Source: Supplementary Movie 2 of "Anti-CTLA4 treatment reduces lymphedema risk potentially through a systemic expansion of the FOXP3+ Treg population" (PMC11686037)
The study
The authors ask whether anti-CTLA4 antibody, a cancer immunotherapy, affects secondary lymphedema. In mice, they remove a ring of tail skin 2 cm from the tail base and ablate the collecting lymphatic vessels, then inject antibody into the abdomen on days 3, 6, 9 and 12.

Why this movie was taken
It is the treated example (label aCTLA4) of a live lymphatic function test two weeks after surgery; Supplementary Movie 1 is the control counterpart. The text cites both with its experiments on female BALB/c mice. Near-infrared fluorescence stereomicroscopy, single grey panel: brightness reports P20D800, a PEGylated lymphatic tracer dye. 5 µl was infused into the skin near the tail tip at 0.5 µl/min for 10 min, while a tail region about 1 cm distal to the surgical margin (towards the tip) was recorded for 20 min. No cells are labelled. The printed clock reads 02:56 (min:s) in the first usable frame and 19:56 in the last. Scale bar 1000 µm.

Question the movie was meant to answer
When, where and how much does the infused tracer appear in this region of the treated tail over the recording?

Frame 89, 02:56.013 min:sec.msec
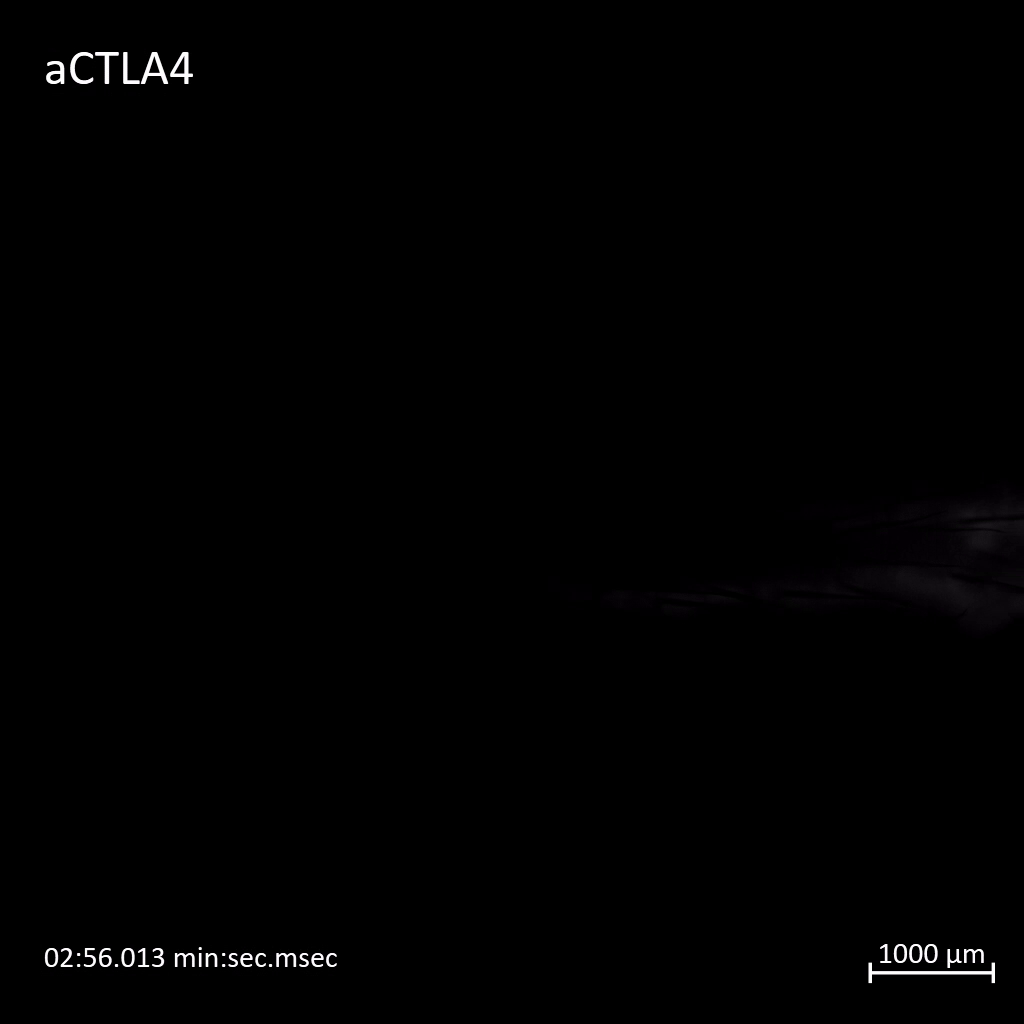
The mouse tail drains interstitial fluid into blind-ended initial lymphatics in the dermis, whose loosely joined endothelial cells let fluid and macromolecules in. These normally feed deeper collecting vessels, where muscle contraction and valves drive lymph toward the tail base. Here surgery removed a ring of skin and ablated the collectors at the wound two weeks ago, so lymph arriving there must find another route or back up into the skin. Collectors farther toward the tip, as in this region, may survive. P20D800 is large enough to favour lymphatic uptake over blood capillaries, so its arrival tests how fluid put into the tip skin travels here in an animal given anti-CTLA4.

Tracer is absent until about 02:40. It then enters from one end, presumably the tip side, and by 02:56 its lead streak reaches about 3.3 mm into the region, roughly 200 µm/s, far faster than diffusion. A band about 1 mm wide feeds this streak and a shorter one beside it. Flow along such narrow paths suggests lymphatic vessels, either dermal or deeper collectors, though loosened, oedematous dermis could also channel fluid. The thin dark lines are probably hairs. Most of the region still has no detectable tracer.

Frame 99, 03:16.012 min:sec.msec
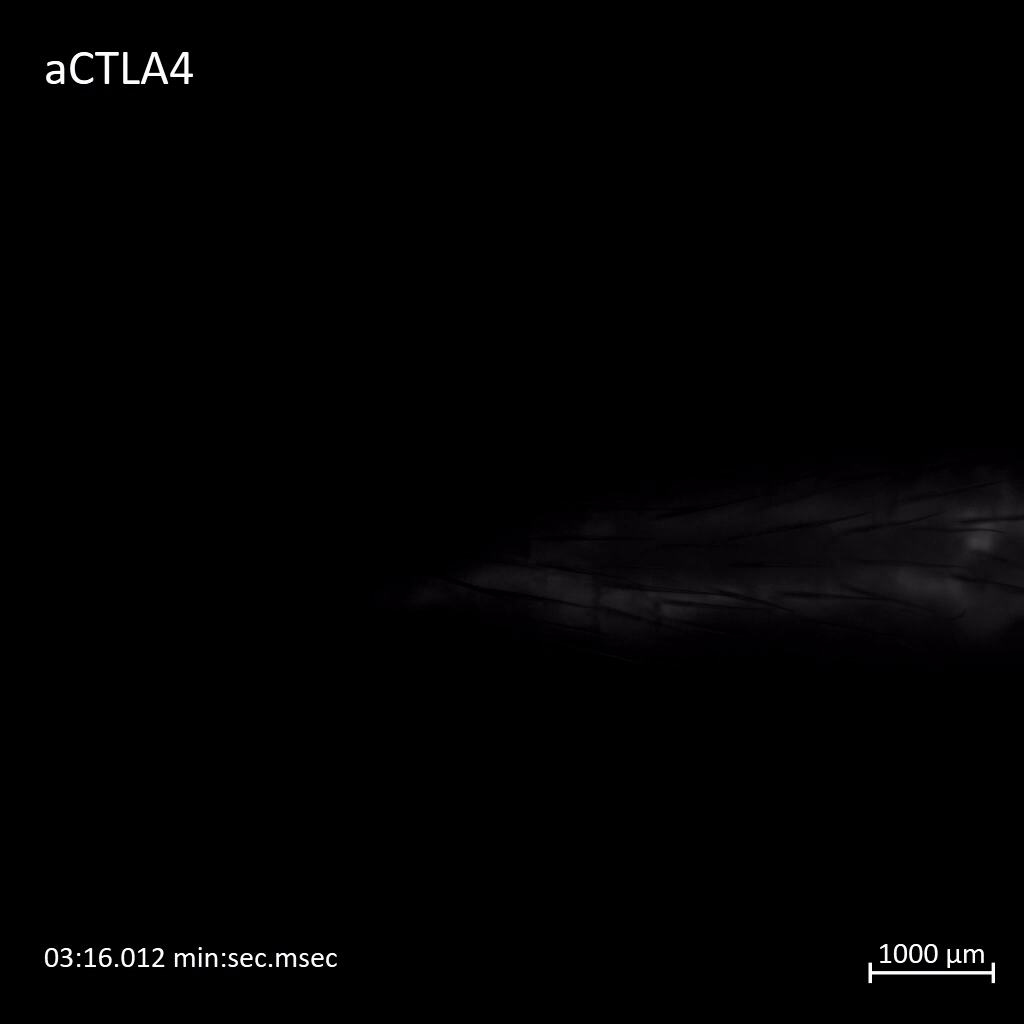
Tracer is being carried toward the tail base by flow: its detectable lead edge advances about 1.6 mm in 20 s, roughly 80 µm/s. Diffusion of a PEGylated dye would cover only tens of micrometres in that time, and interstitial seepage is usually far slower. This strengthens the case for open channels, dermal lymphatics or a deeper collector, probably driven largely by infusion pressure so far. The advance is stop-start: about 1.1 mm in the first 8 s, then almost no progress for another 8 s, then onward again. A vessel that fills segment by segment would do this, but so would a scale edge hiding a faint front, so this alone is not evidence of pumping.

The shorter path gains about 2 mm and nearly catches up, while the dim gap between the two fills and the tip-side band widens to about 1.5 mm. Tracer may be entering cross-connected capillaries, leaking into dermis, or scattering light from deeper vessels. The brightest spots strengthen in place, suggesting local pooling or shallower tracer rather than moving packets of lymph.

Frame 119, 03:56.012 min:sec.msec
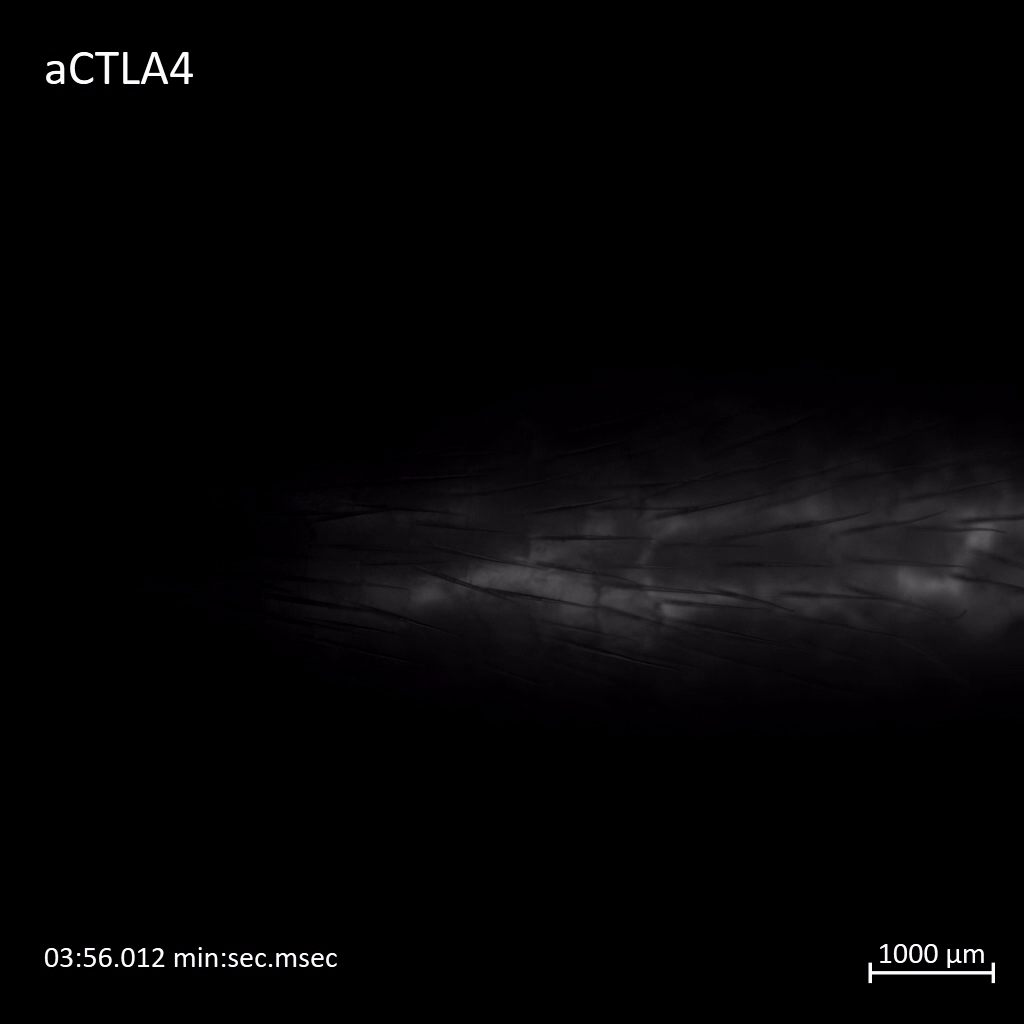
Tracer keeps moving toward the tail base, but its front now surges and falls back. It sits near 5.7 mm into the region around 03:36, surges to about 6.8 mm by 03:52, then retreats to about 6.1 mm by 03:56, so the net gain is about 1.2 mm in 40 s, roughly 30 µm/s. Steady infusion through passive tissue should not pull a front backward. A vessel that contracts and empties, or leaks back through poorly closing valves, could, so this is a first hint of active pumping. One reversal of a faint edge is not proof. Behind the front, the signal spans more than 1 mm and the tip-side signal widens to about 2 mm, so more of the skin's width now carries tracer.

A thin oblique link now joins the two main paths. Mouse tail dermis is known to contain a honeycomb-like lymphatic capillary network (PMC3040774), so this is probably a cross-connection filling. Leakage into dermis and scattered light could still explain the diffuse haze. The brightest patches strengthen in place and some have straight crosswise edges, so tail scales probably shape them, weakening the earlier suggestion of pooling.

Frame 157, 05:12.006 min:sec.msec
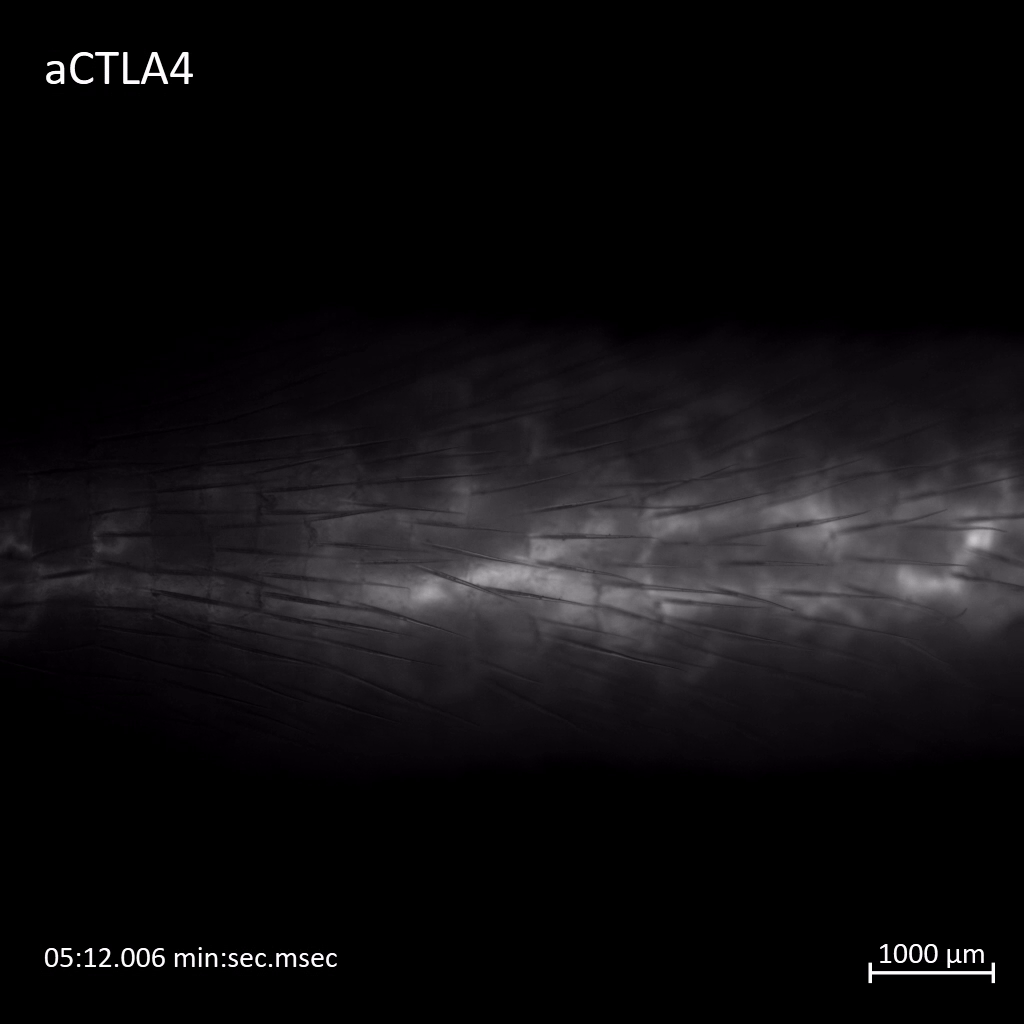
A lymphatic vessel now shows rhythmic emptying and refilling on the base-side part of the lead path. After tracer reaches the base-side end by about 04:18, covering the last 2 mm in about 22 s, the signal there does not simply rise. It drops sharply and recovers about every 12 to 20 s, at first by up to 40%. Contraction of a muscular collecting vessel, squeezing tracer out and then refilling, best explains this, so collectors distal to the wound probably survive and still beat. Flow from the tip has not been stopped at this distance; whether tracer crosses the wound lies outside this view.

The skin also fills and spreads sideways. Signal rises steadily elsewhere, stays strongest along the original paths and on the tip side, and widens to about 3.4 mm, probably much of the visible tail width. Brighter borders partly surround dim patches, as expected if tracer fills the dermal capillary mesh around uncoloured tissue. That fits backflow into skin capillaries when collectors are interrupted downstream, though infusion alone can fill this mesh in normal tails, and haze may be leakage or scatter. Overall supply still exceeds removal.

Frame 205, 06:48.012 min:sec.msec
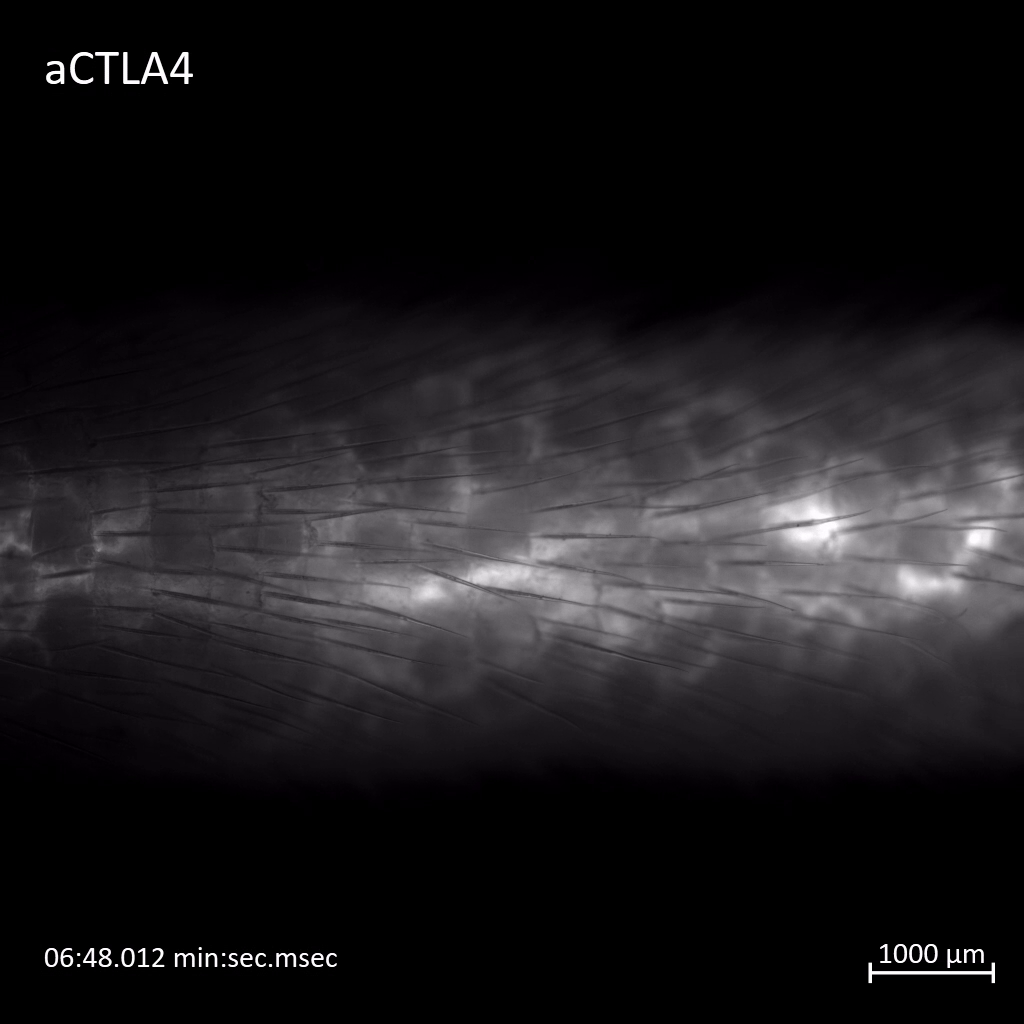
The original path pumps while the skin around it keeps loading. The base-side stretch dips about five times a minute. From about 05:34 the stretch between midway and the tip side starts a faster rhythm of its own, about nine dips a minute and 9% deep. The fast rhythm is confined to this path, so breathing or lamp flicker is unlikely, and neighbouring stretches keep different rates, as valve-bounded segments of a collecting vessel can. In mouse tails, lymphatic contractions are known to appear as such intensity fluctuations of a PEGylated near-infrared tracer (PMC8123113). Their start may reflect rising filling pressure.

One site loads faster than its neighbours: a patch about 0.5 mm across on the tip side brightens progressively from 05:12 to 06:48 and passes the patches that were brightest before. Because this growth is local and sustained, tracer may be filling a dilated or slow-draining capillary segment, or leaking into dermis. Brighter rims emerge around dim islands roughly 0.4 mm across on both flanks, strengthening the case for a filling capillary mesh, although scales may shape the pattern. The haze reaches nearly 4 mm across, partly through scatter. Clearance is not yet visible.

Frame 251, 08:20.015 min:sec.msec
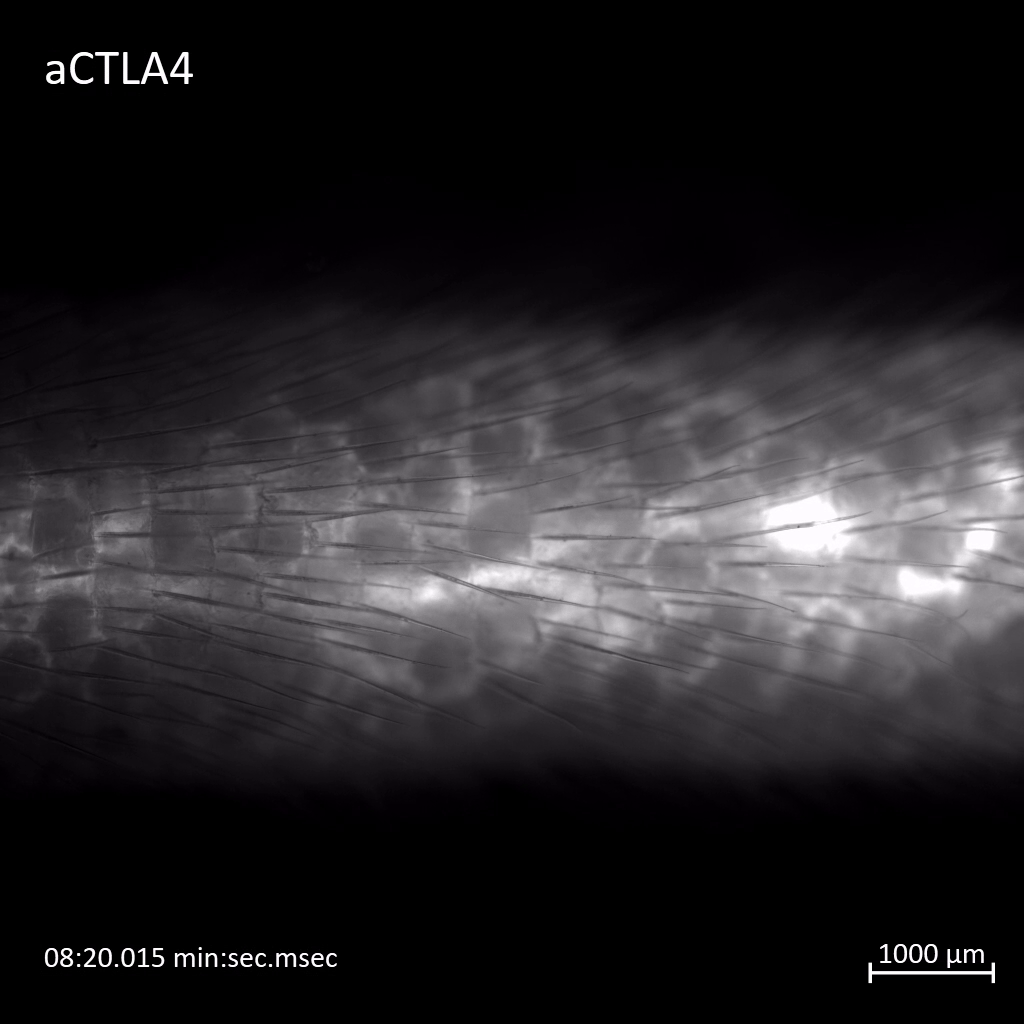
The collecting path pumps at its fastest while infusion is probably still running. The stretch between midway and the tip side dips about nine times a minute, the midway stretch about seven or eight, and the base-side stretch about six. A neighbouring patch of tissue, between this path and the main focal site, began about 06:44 to darken by roughly 12% and recover four or five times a minute, so a side branch or a deeper vessel there probably contracts too. Segments beating at different rates imply that contraction is not coordinated along the whole vessel.

Pumping does not stop the skin from loading, mostly on the tip side. The focal patch grows steadily from about 0.5 to 0.65 mm without moving. Its core is now saturated, so its true gain is hidden and glare may account for some of the spread. Two smaller patches closer to the tip also brighten in place to saturation. Several fixed sites are accumulating tracer, probably in distended or slowly draining capillaries, or in dermis where it has leaked out. Rims around the dim islands become clearer on both flanks, which further supports a filling capillary mesh over uniform seepage. No clearance is visible.

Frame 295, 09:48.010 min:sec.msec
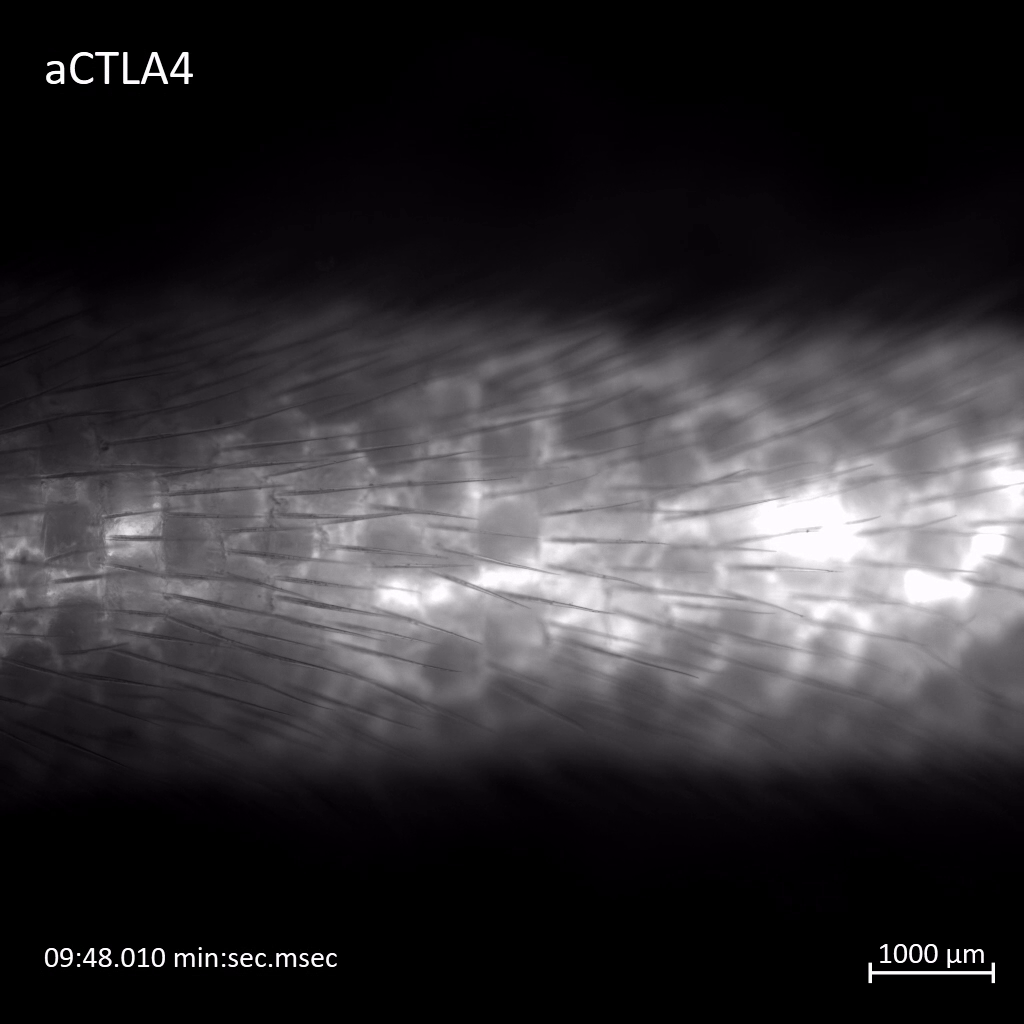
The path keeps pumping as the skin gains tracer along the whole viewed length. The stretch nearest the tip side holds about nine dips a minute, while the midway and base-side stretches run at about five or six and the branch-like site beside the path slows to about three. Strong local loading is no longer confined to the tip side: the original path midway brightens to near saturation in a few patches, and a scale-bordered patch about 0.45 mm across, some 5 mm closer to the base than the main focal site, brightens clearly. Tracer is therefore still delivered past the tip-side sites, although a tail shift of about 60 µm near 08:50 may add to the midway rise.

The main focal patch spreads gradually from about 0.65 to 0.9 mm, while the two nearer the tip enlarge slightly and begin to join. Continued filling of distended capillaries or leakage into dermis could cause this, but glare around saturated cores exaggerates the spread. The dim islands also lighten while their rims stay brighter, probably from scatter or from tracer seeping out of the mesh. No net clearance is visible. If the clock began with infusion, supply is about to stop, which will test removal.

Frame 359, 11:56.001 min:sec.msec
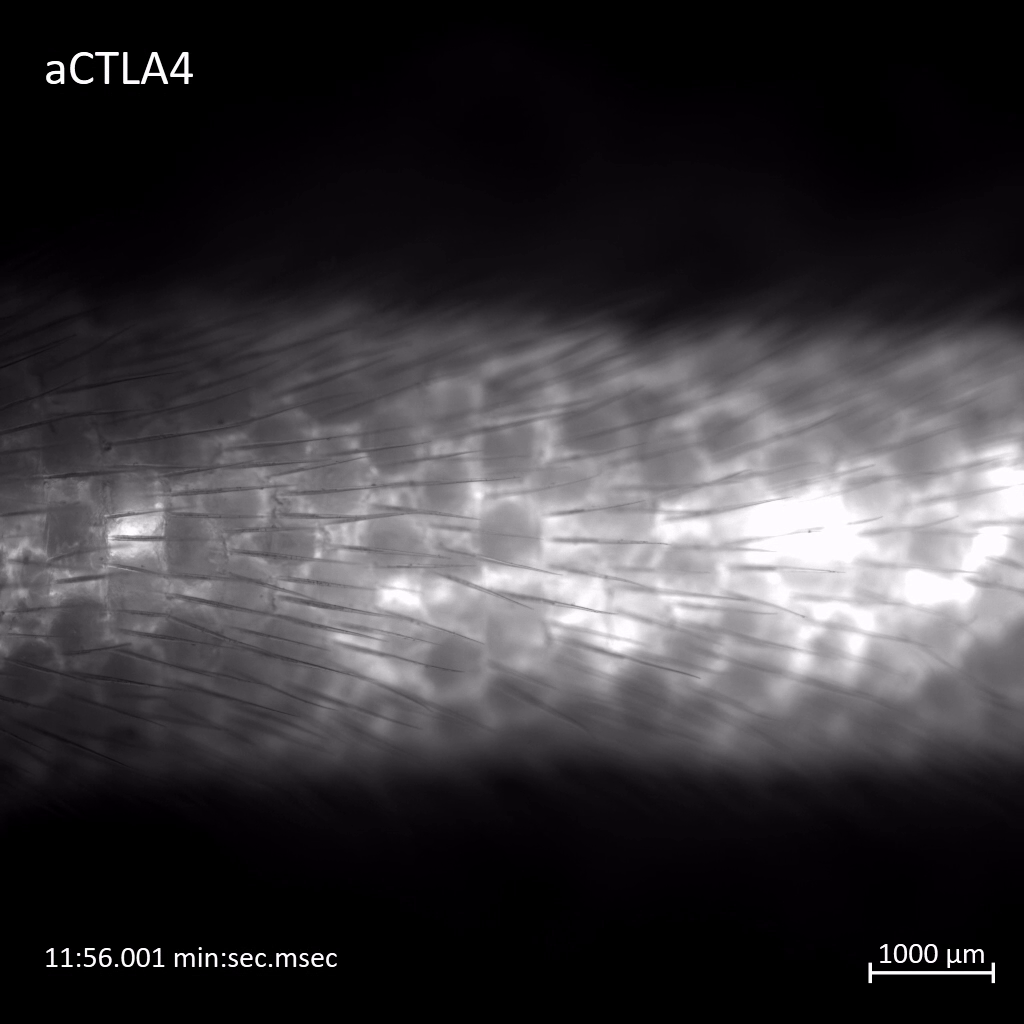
Loading gives way to redistribution and pumping slows. Region-wide signal rises only about 10% further and levels off near 11:00, as expected if infusion ended near 10:00. The fast rhythm between midway and the tip side persists until about 10:54, then breaks into single contractions about every 25 to 60 s. The midway stretch slows to about four a minute and the branch-like site to two, while the base-side stretch still beats about six times a minute. Collecting vessels are known to beat faster at higher pressure (PMC12425481), so fading infusion pressure probably explains the slowdown. Each midway beat dims the path briefly, and 11:56 catches one, but its level between beats also falls slightly after 10:46, so removal may now outpace supply there.

The scale-bordered patch closer to the base brightens to its peak, so some tracer is probably moving on toward the wound. The main focal site does not empty. Its saturated area widens modestly, from about 0.9 to 1.1 mm, mostly toward the base, and the tip-side patches stay bright. This fits tracer held in slow-draining capillaries or leaked into dermis, with residual inflow; glare hides the true amount.

